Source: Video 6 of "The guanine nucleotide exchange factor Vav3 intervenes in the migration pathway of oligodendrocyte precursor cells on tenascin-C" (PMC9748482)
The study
The authors grow oligospheres (floating clusters of oligodendrocyte precursor cells, OPCs) from embryonic mouse cortex, plate them whole on different coatings (poly-D-lysine control, laminin-1, laminin-2, tenascin-C, tenascin-R) and film them by time-lapse video microscopy. They compare Vav3+/+ and Vav3-/- littermates. Vav3 activates small Rho GTPases, which regulate the cytoskeleton.

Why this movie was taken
It is an example of the wild-type condition on the extracellular matrix glycoprotein tenascin-C; the label in the frames reads "Vav3+/+ on TnC". It is a single panel of greyscale transmitted light with no fluorescent marker. The large round, granular bodies are the plated oligospheres. No inhibitor is named in the label. The methods state one image every 8 min for 24 h at 37°C, but the file has 129 frames, fewer than that would give, so its exact time span is unsure. No clock or scale bar is visible in the frames supplied.

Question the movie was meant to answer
How do wild-type oligospheres and their cells behave over time on tenascin-C, and do cells move, how far and along what kind of paths?

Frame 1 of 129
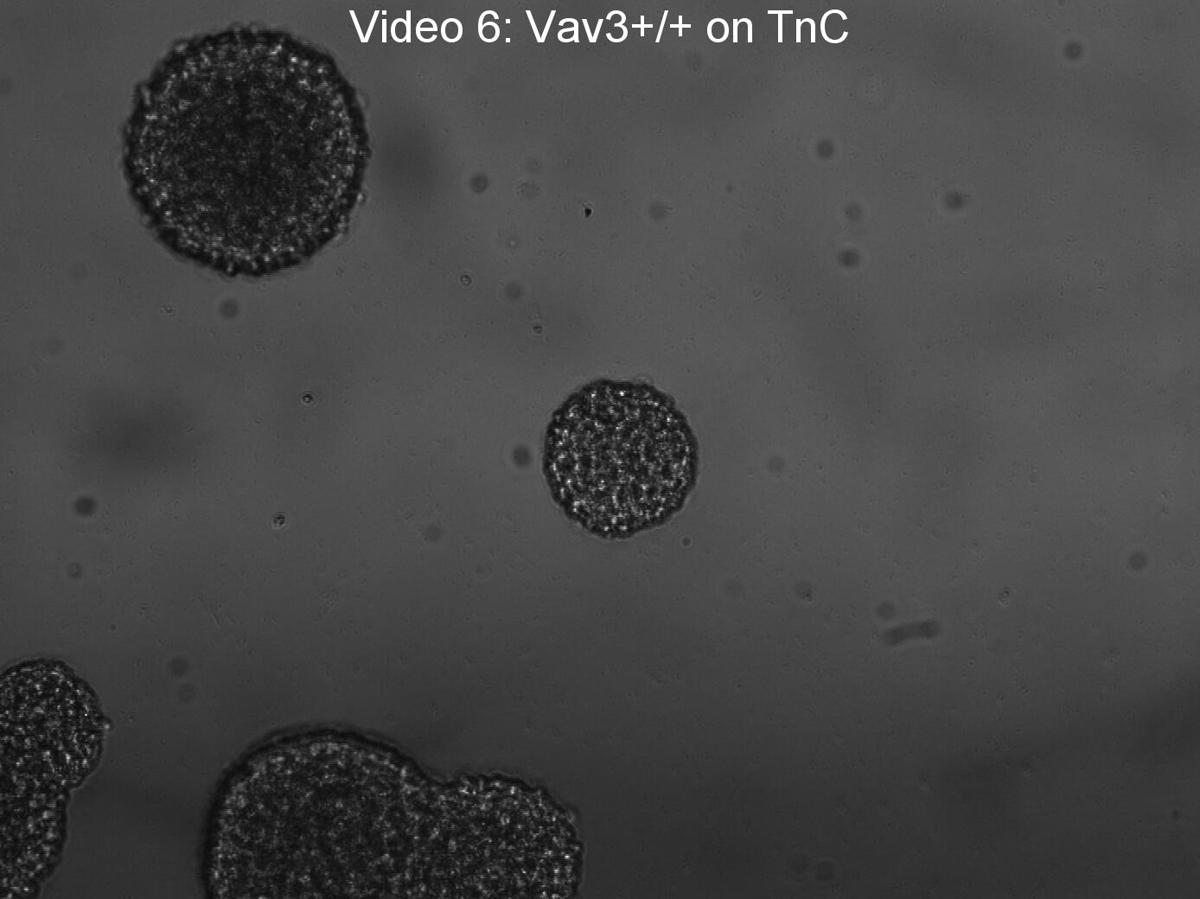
Each oligosphere is a cluster of oligodendrocyte precursor cells (OPCs), probably with some earlier progenitors, held together by cell-cell adhesion. Once a sphere settles, its lowest cells can bind the substrate. OPCs normally leave by extending actin-rich processes, gripping the matrix through integrins and other receptors, and pulling the cell body along. Vav3 helps couple such receptors to Rho-family GTPases such as Rac1 and RhoA, which drive protrusion and contraction. These wild-type cells keep Vav3, so they provide the reference for the knockout. The coating, tenascin-C, is an ambivalent substrate: in other work it often supports OPC adhesion and migration poorly compared with laminin. The test is therefore whether cell-matrix traction can overcome cohesion within the sphere.

For now cohesion dominates. The two isolated spheres are compact and nearly circular, their rims bumpy with rounded surface cells, and no processes or emigrated cells surround them. The larger one transmits less light at its core, as expected of a thicker mass of cells; this alone does not show necrosis. The two lobed bodies at the field's edge are probably spheres that are fusing. A few tiny specks on the open coating could be debris or stray cells. A single frame cannot tell whether the spheres are firmly attached or merely resting.

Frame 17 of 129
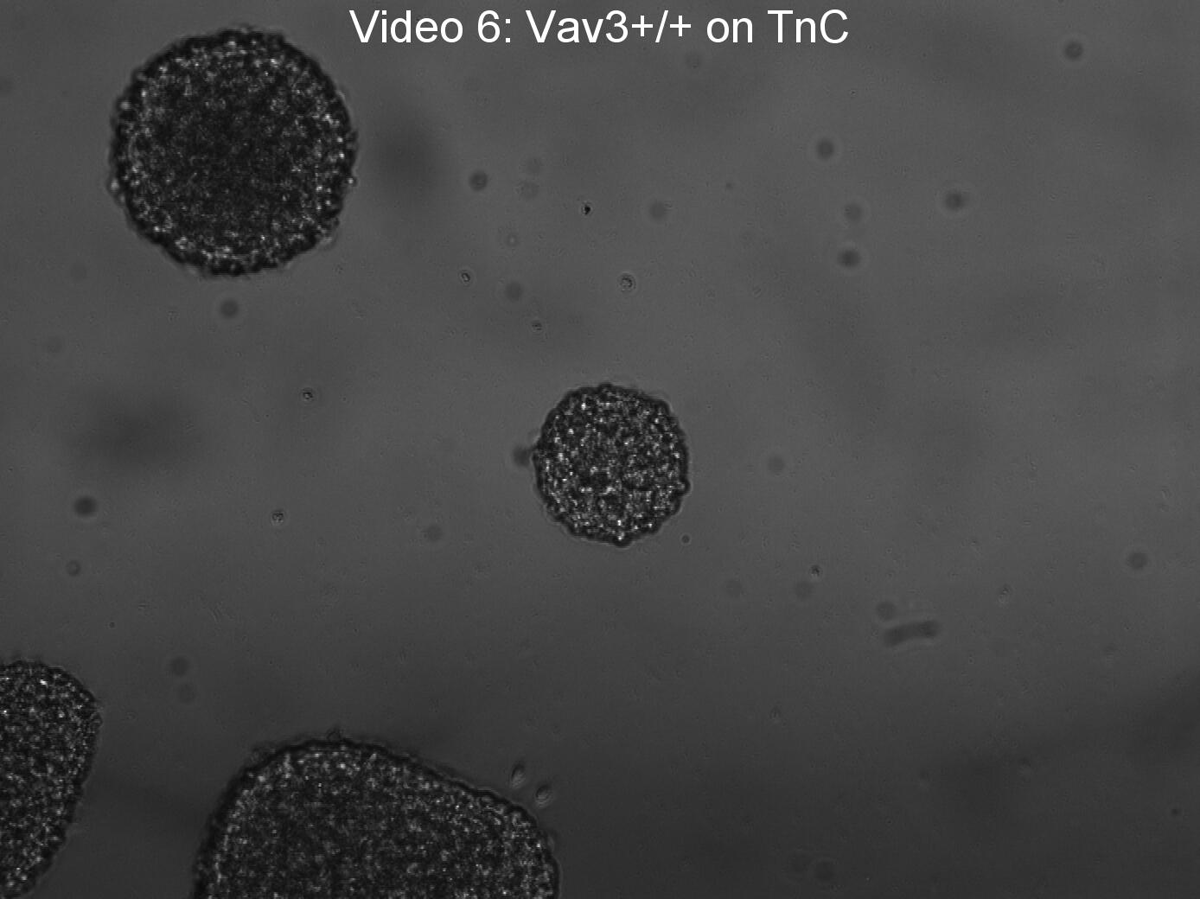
The touching spheres are fusing, showing that cells still adhere strongly to one another and probably exchange neighbours. The cleft in the larger pair fills in steadily until the outline is one smooth, convex shoulder, and the smaller pair loses its notch too. Like a viscous droplet, such an aggregate probably rounds up because cell-cell adhesion and cortical actomyosin tension favour less exposed surface. Vav3 could influence this tension, but one genotype cannot show it.

Matrix traction remains weak by comparison. The isolated spheres stay round, without an outgrowth halo, and all the spheres shift slightly in the same direction while specks on the coating hold position. That rules out stage drift and suggests loose attachment with passive sliding or rolling rather than independently directed crawling. In the last third of the interval, three small bodies come off the fused mass. Two lie side by side and elongate. The third trails a thin strand to the rim for about two frames and is then gone, drawn back or out of view. They may be the first emigrating cells, or cells merely shed or protruding from the surface; the strand favours cells still adhering to the rim.

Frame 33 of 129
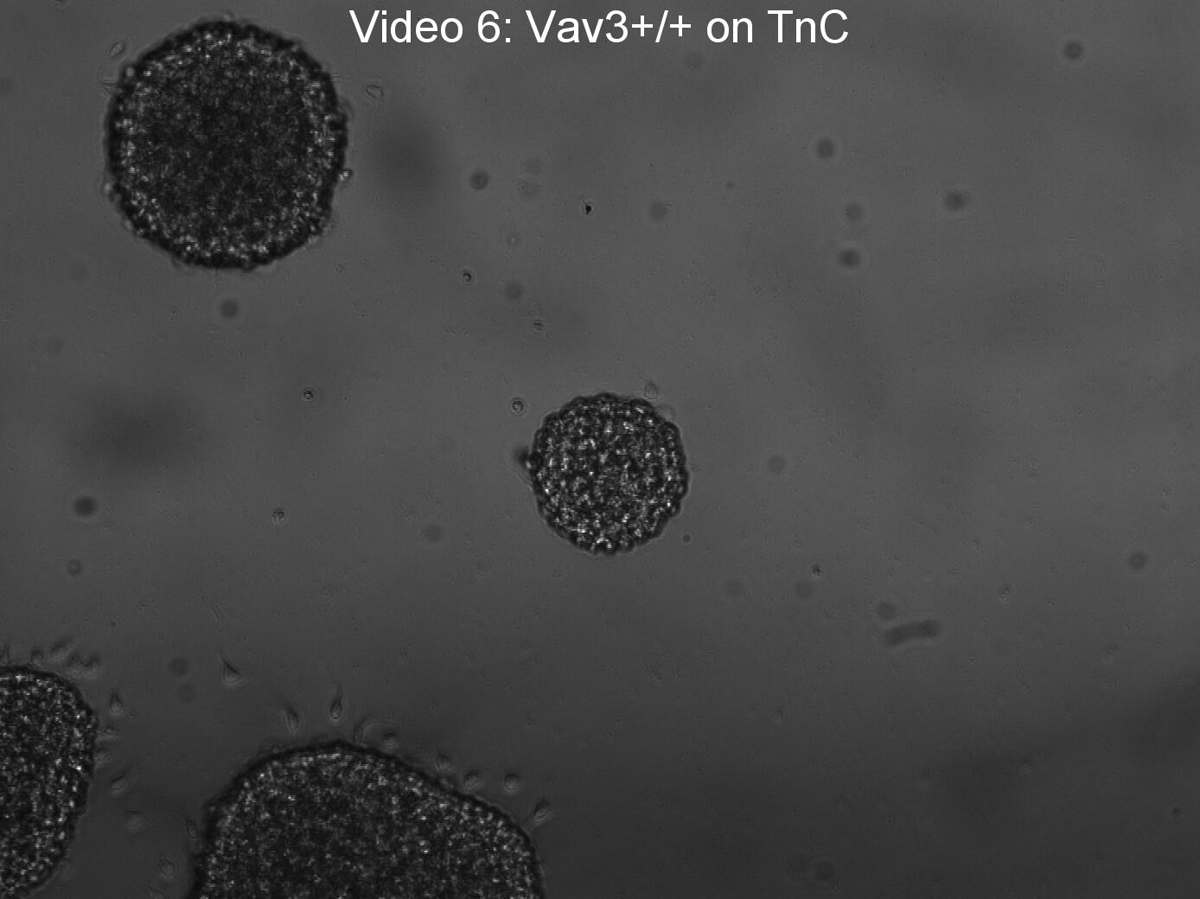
Cells at the base of the spheres now generate enough traction on tenascin-C to break away, though the first attempts can fail. One of the two elongated bodies off the larger fused mass goes back to the rim and disappears within a few frames; the other points a process outward and stays free. Around both fused bodies, isolated cells then become a sparse fringe, many spindle- or teardrop-shaped and pointing outward. This shape fits a leading process, probably driven by Rac-dependent actin, ahead of a trailing soma. One cell between the two bodies has gone farther than the rest.

The isolated spheres lag. Beneath the large one, a cell extends a thin process at frame 28 and its soma partly emerges by frame 30, but both are withdrawn by frame 32, as if the grip failed against cohesion within the sphere. The small sphere has one or two cells at its edge.

Cohesion still holds the bulk together, since no sphere flattens or spreads as a sheet, and the fused mass draws in slightly on one side. The isolated spheres now shift in opposite directions, which argues against shared passive sliding.

One small round body, probably a stray cell, travels to near the small sphere, fastest midway, while neighbouring specks stay put; passive drift remains possible.

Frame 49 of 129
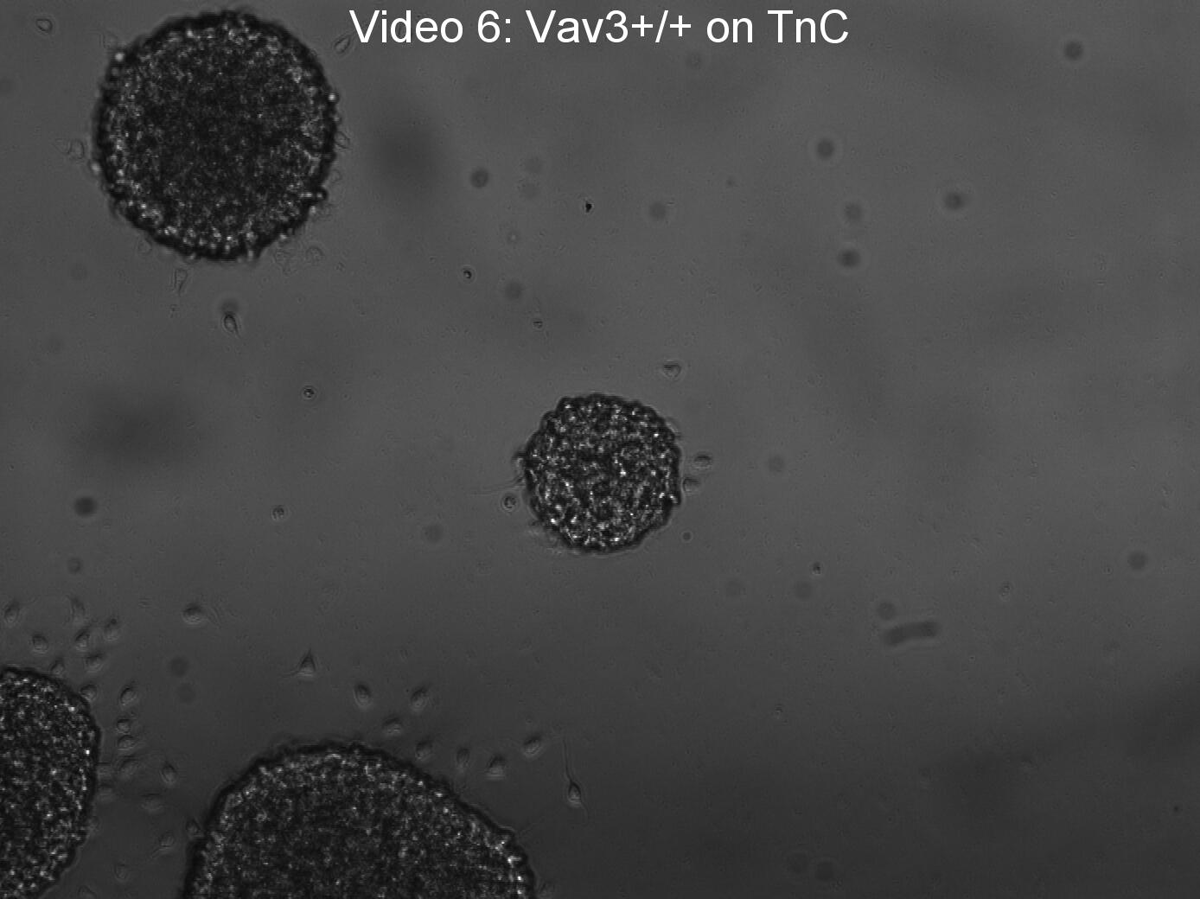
Single-cell emigration now involves every sphere in view, so the wild-type cells can generate traction on tenascin-C, though movement is intermittent. Beneath the large isolated sphere, where a cell had just been pulled back, a long, thin process extends again. This time the soma leaves the rim within about two frames of showing there, the process shortens, and the cell makes little further headway, while several more cells emerge along the same side. This extend-then-follow sequence fits a leading process anchoring before actomyosin contraction pulls the soma; Vav3-dependent Rac and Rho signalling may contribute, but is not visible here. The stall could mean weak grip or a pause before re-polarising.

Around the fused bodies, the fringe widens into scattered cells with gaps between them. Not all point radially: one beside the larger body stops, first keeps a thin process back to the rim and later bears a long one roughly along it, suggesting reorientation. The small sphere now has cells on its far flank and fine processes on the other.

The stray round body slides along the small sphere's flank, then stops; drift remains possible. The spheres still do not flatten, so cohesion holds most cells.

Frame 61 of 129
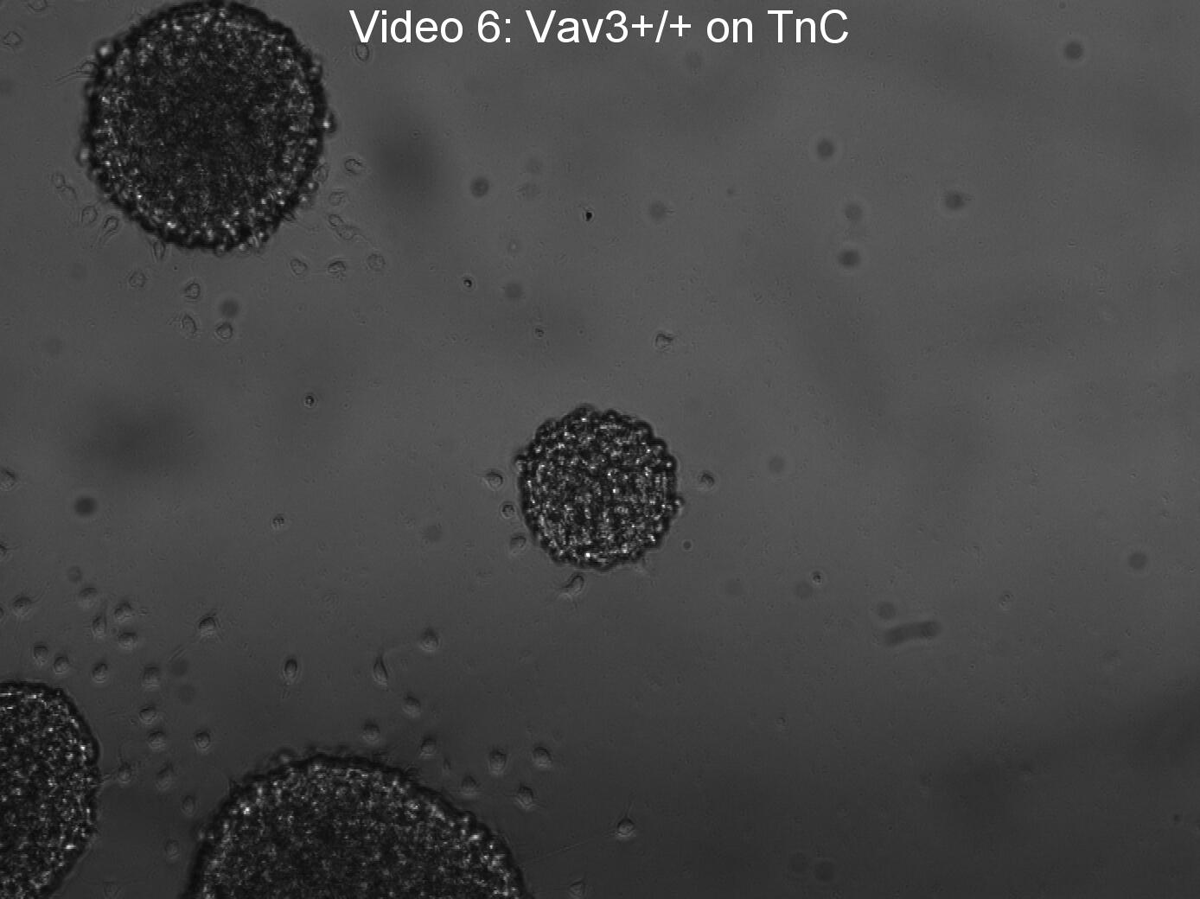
The large isolated sphere now catches up: single OPCs leave its underside and flanks and form a sparse arc where only a few cells stood before. Along one flank, two neighbours crawl outward by a few cell lengths, while a third barely moves. The sphere body shifts slightly the opposite way relative to specks on the coating, so some cells may simply have been uncovered; recoil from their traction is possible but unproven.

Movement remains saltatory. The earlier stalled cell extends a long process, then withdraws it without moving its soma, as if the contact failed to mature into a grip that Rho-driven contraction could use. Beside the larger fused body, the cell with the long process travels away from where it pointed, then pauses; that process was probably trailing or abandoned, so process direction alone does not predict the path.

The small sphere releases a cell where fine processes extended earlier, and the fused bodies' fringes disperse into the gap between them. All spheres stay compact, so detachment remains cell by cell.

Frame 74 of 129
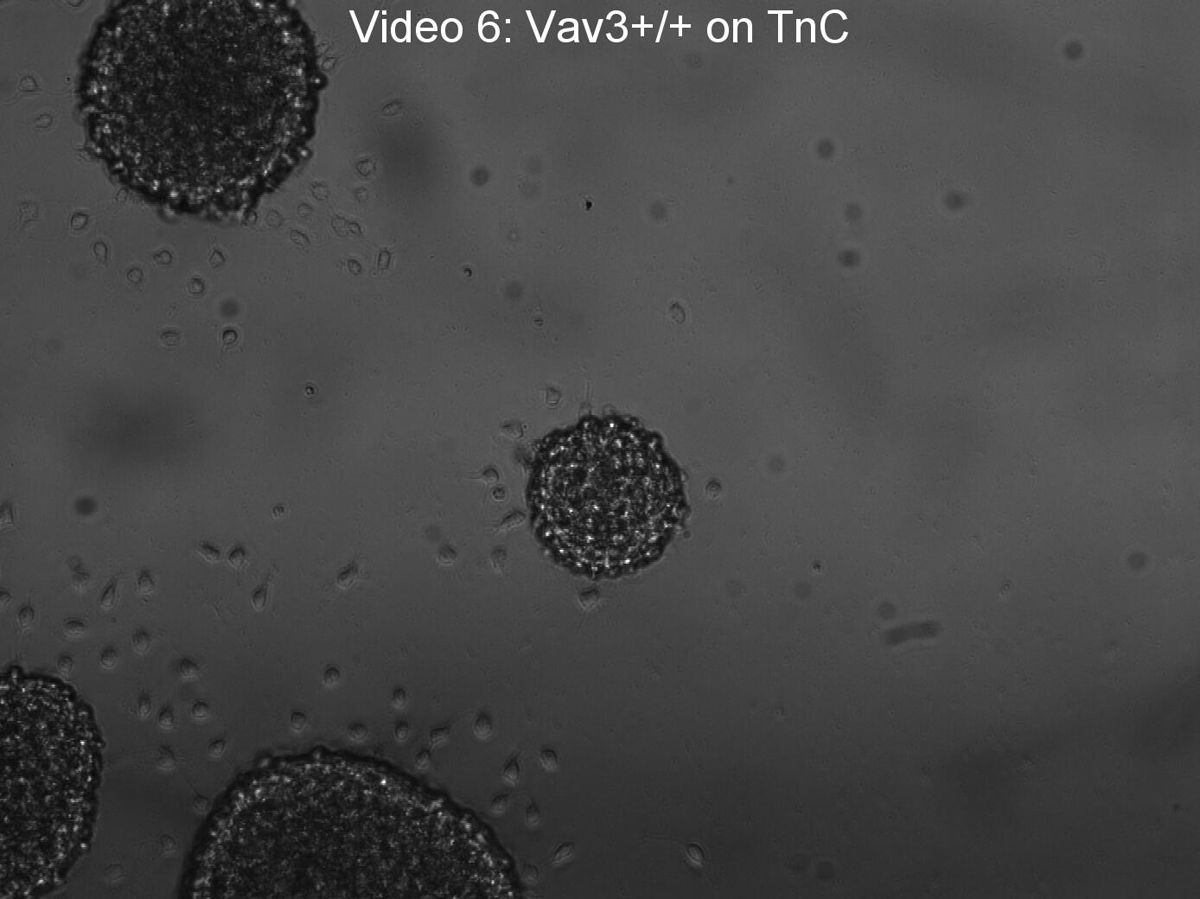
The emigrated OPCs now spread farther, but along two kinds of path. Some hold one polarity: an OPC beside the larger fused body crawls steadily away for three to four cell lengths, and another from the gap between the fused bodies extends a long leading process, then brings its soma several lengths into open coating. The first OPC to leave the large isolated sphere, stalled until now, crawls about two cell lengths outward, but then comes back most of that way toward the sphere; a neighbour steps outward and back, while another barely moves. Such reversals suggest protrusive activity, probably Rac-driven, switching cell ends because adhesions on tenascin-C are not stabilised. Attraction to neighbours is an alternative, so motility does not guarantee net dispersal.

The small sphere gains cells along one flank, though it shifts away from that side, so some may have been uncovered. The large sphere also retreats from its arc by about a cell length relative to substrate specks, which exaggerates the cells' apparent advance. Both remain compact.

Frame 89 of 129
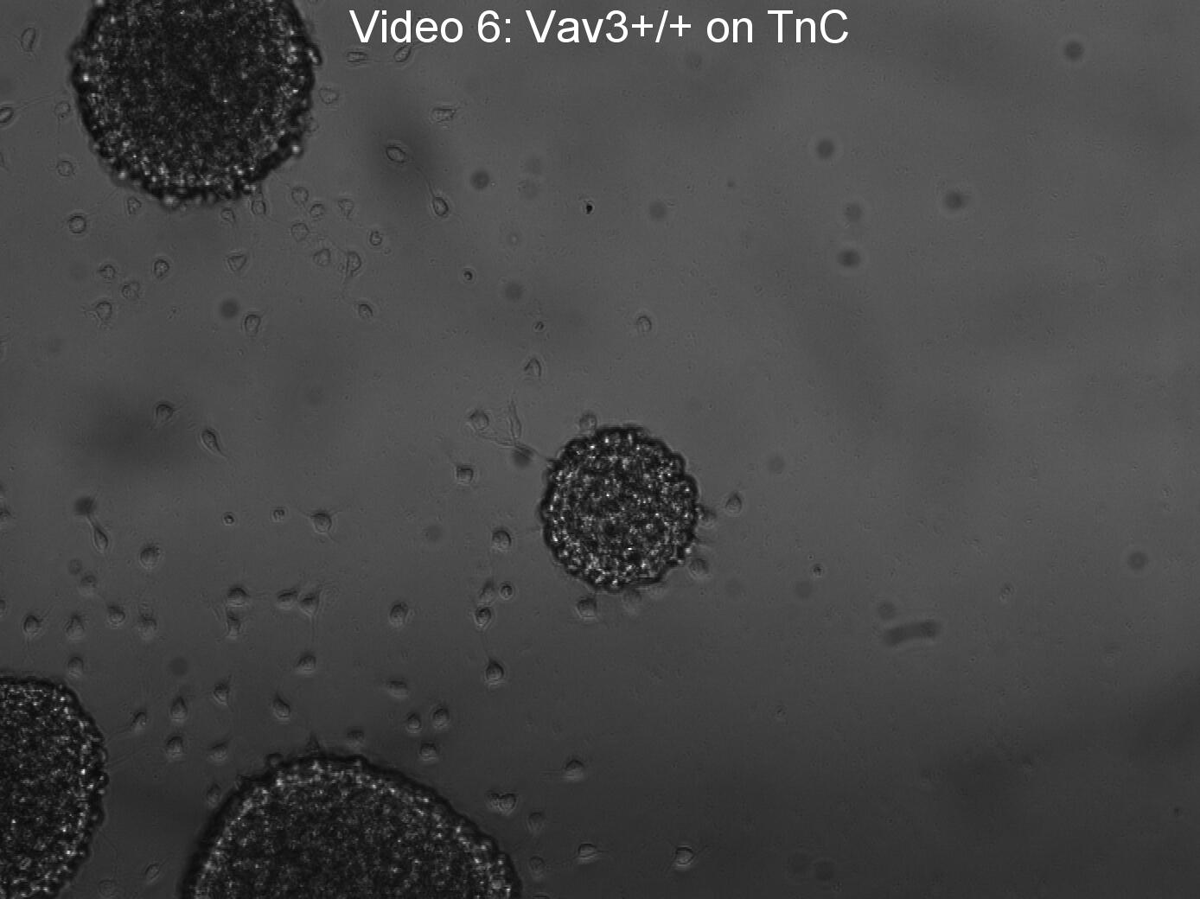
Dispersal now merges the separate outgrowths: OPCs from the fused bodies and the small sphere meet in a loose line of cells with wide gaps. The most persistent path belongs to the same OPC that was first to leave the large isolated sphere, then stalled and turned back. It now keeps a long process pointing outward and crawls about five cell lengths in small steps. A neighbour, briefly joined to it by a thin process, follows for about four. One cell can therefore switch from stalling and reversing to steady travel on tenascin-C, so these are probably changing states rather than fixed cell types. Other cells of the arc move only partway along it and pause.

On one flank of the small sphere, a thin process still tethers departing cells to the rim as the sphere shifts away, so cell-cell adhesion probably persists after the somata separate. New cells also appear on the flank it moves toward, where uncovering cannot explain them; this supports active emigration. The stray round body moves again beside a crawling cell, which may be dragging it. A second small body, still since the start, also slides away without a cell attached, so drift is at least as likely. The spheres remain compact.

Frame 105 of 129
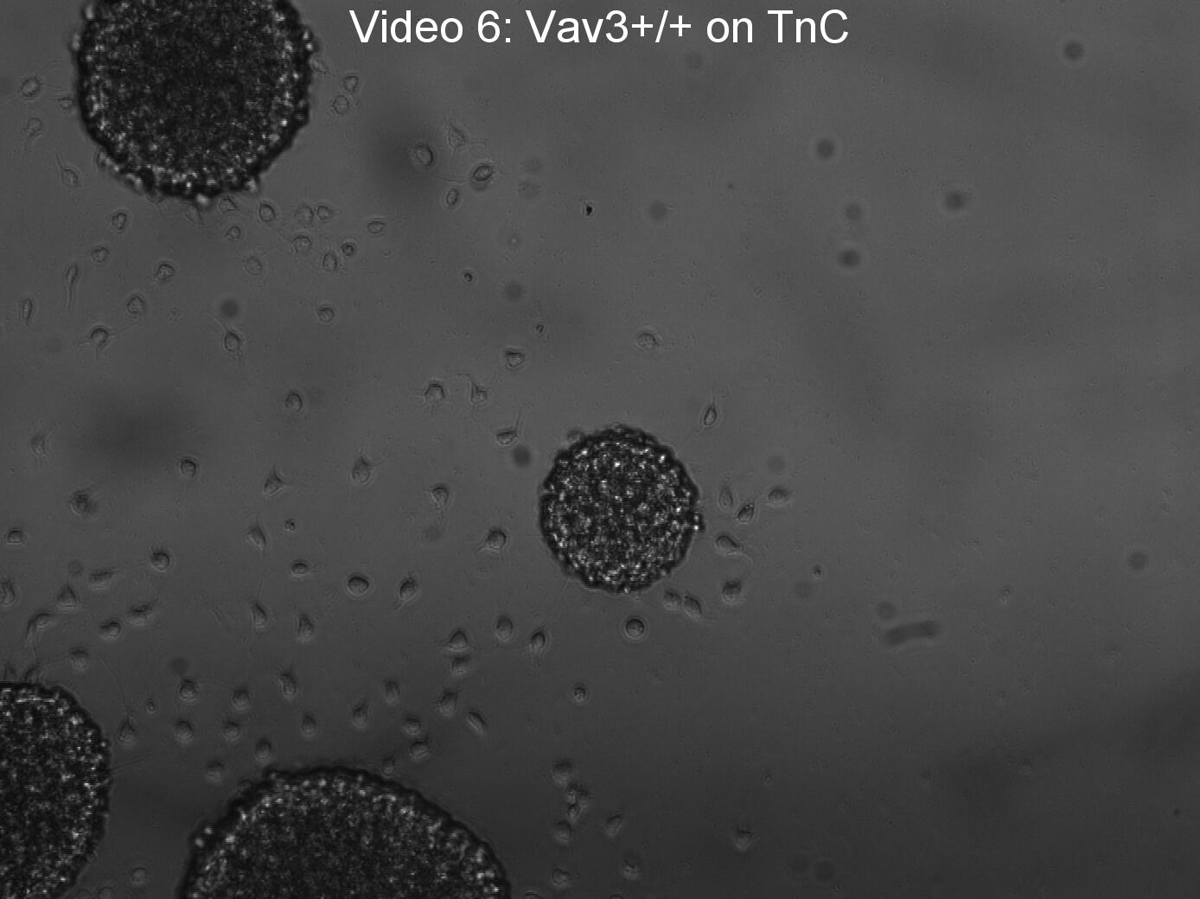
Emigrated cells now divide as well as move. In the gap between the spheres, one OPC rounds up with a sharp outline at frame 91 and another at frame 93; each becomes a doublet a frame later and is then replaced by two cells. Rounding, splitting and separating in this order fit mitosis, so the outgrowth grows by proliferation too. One cell below the small sphere has rounded up by the end.

Emigration also outpaces any movement of the spheres. The small sphere barely shifts, yet cells on its far flank and underside step from the rim to one or two cell lengths away, which uncovering cannot explain. On its upper flank a process projects for several frames before a cell sits free beyond it, repeating the extend-then-follow sequence. The earlier tether disappears quickly, so that adhesion was reversible.

Two gap cells lengthen, lie close together, then separate. This would suit contact-mediated repulsion, part of OPC tiling in other work (PMC8473979). One dividing cell leaves three touching cells near the larger fused body, so lingering contacts can reflect sisters. Beneath the large sphere, one cell darkens, rounds and shrinks into a dense body, which suggests death.

The stray round body slips away from its crawling neighbour, rests, then jumps again, favouring loose drift. Most open coating remains empty.

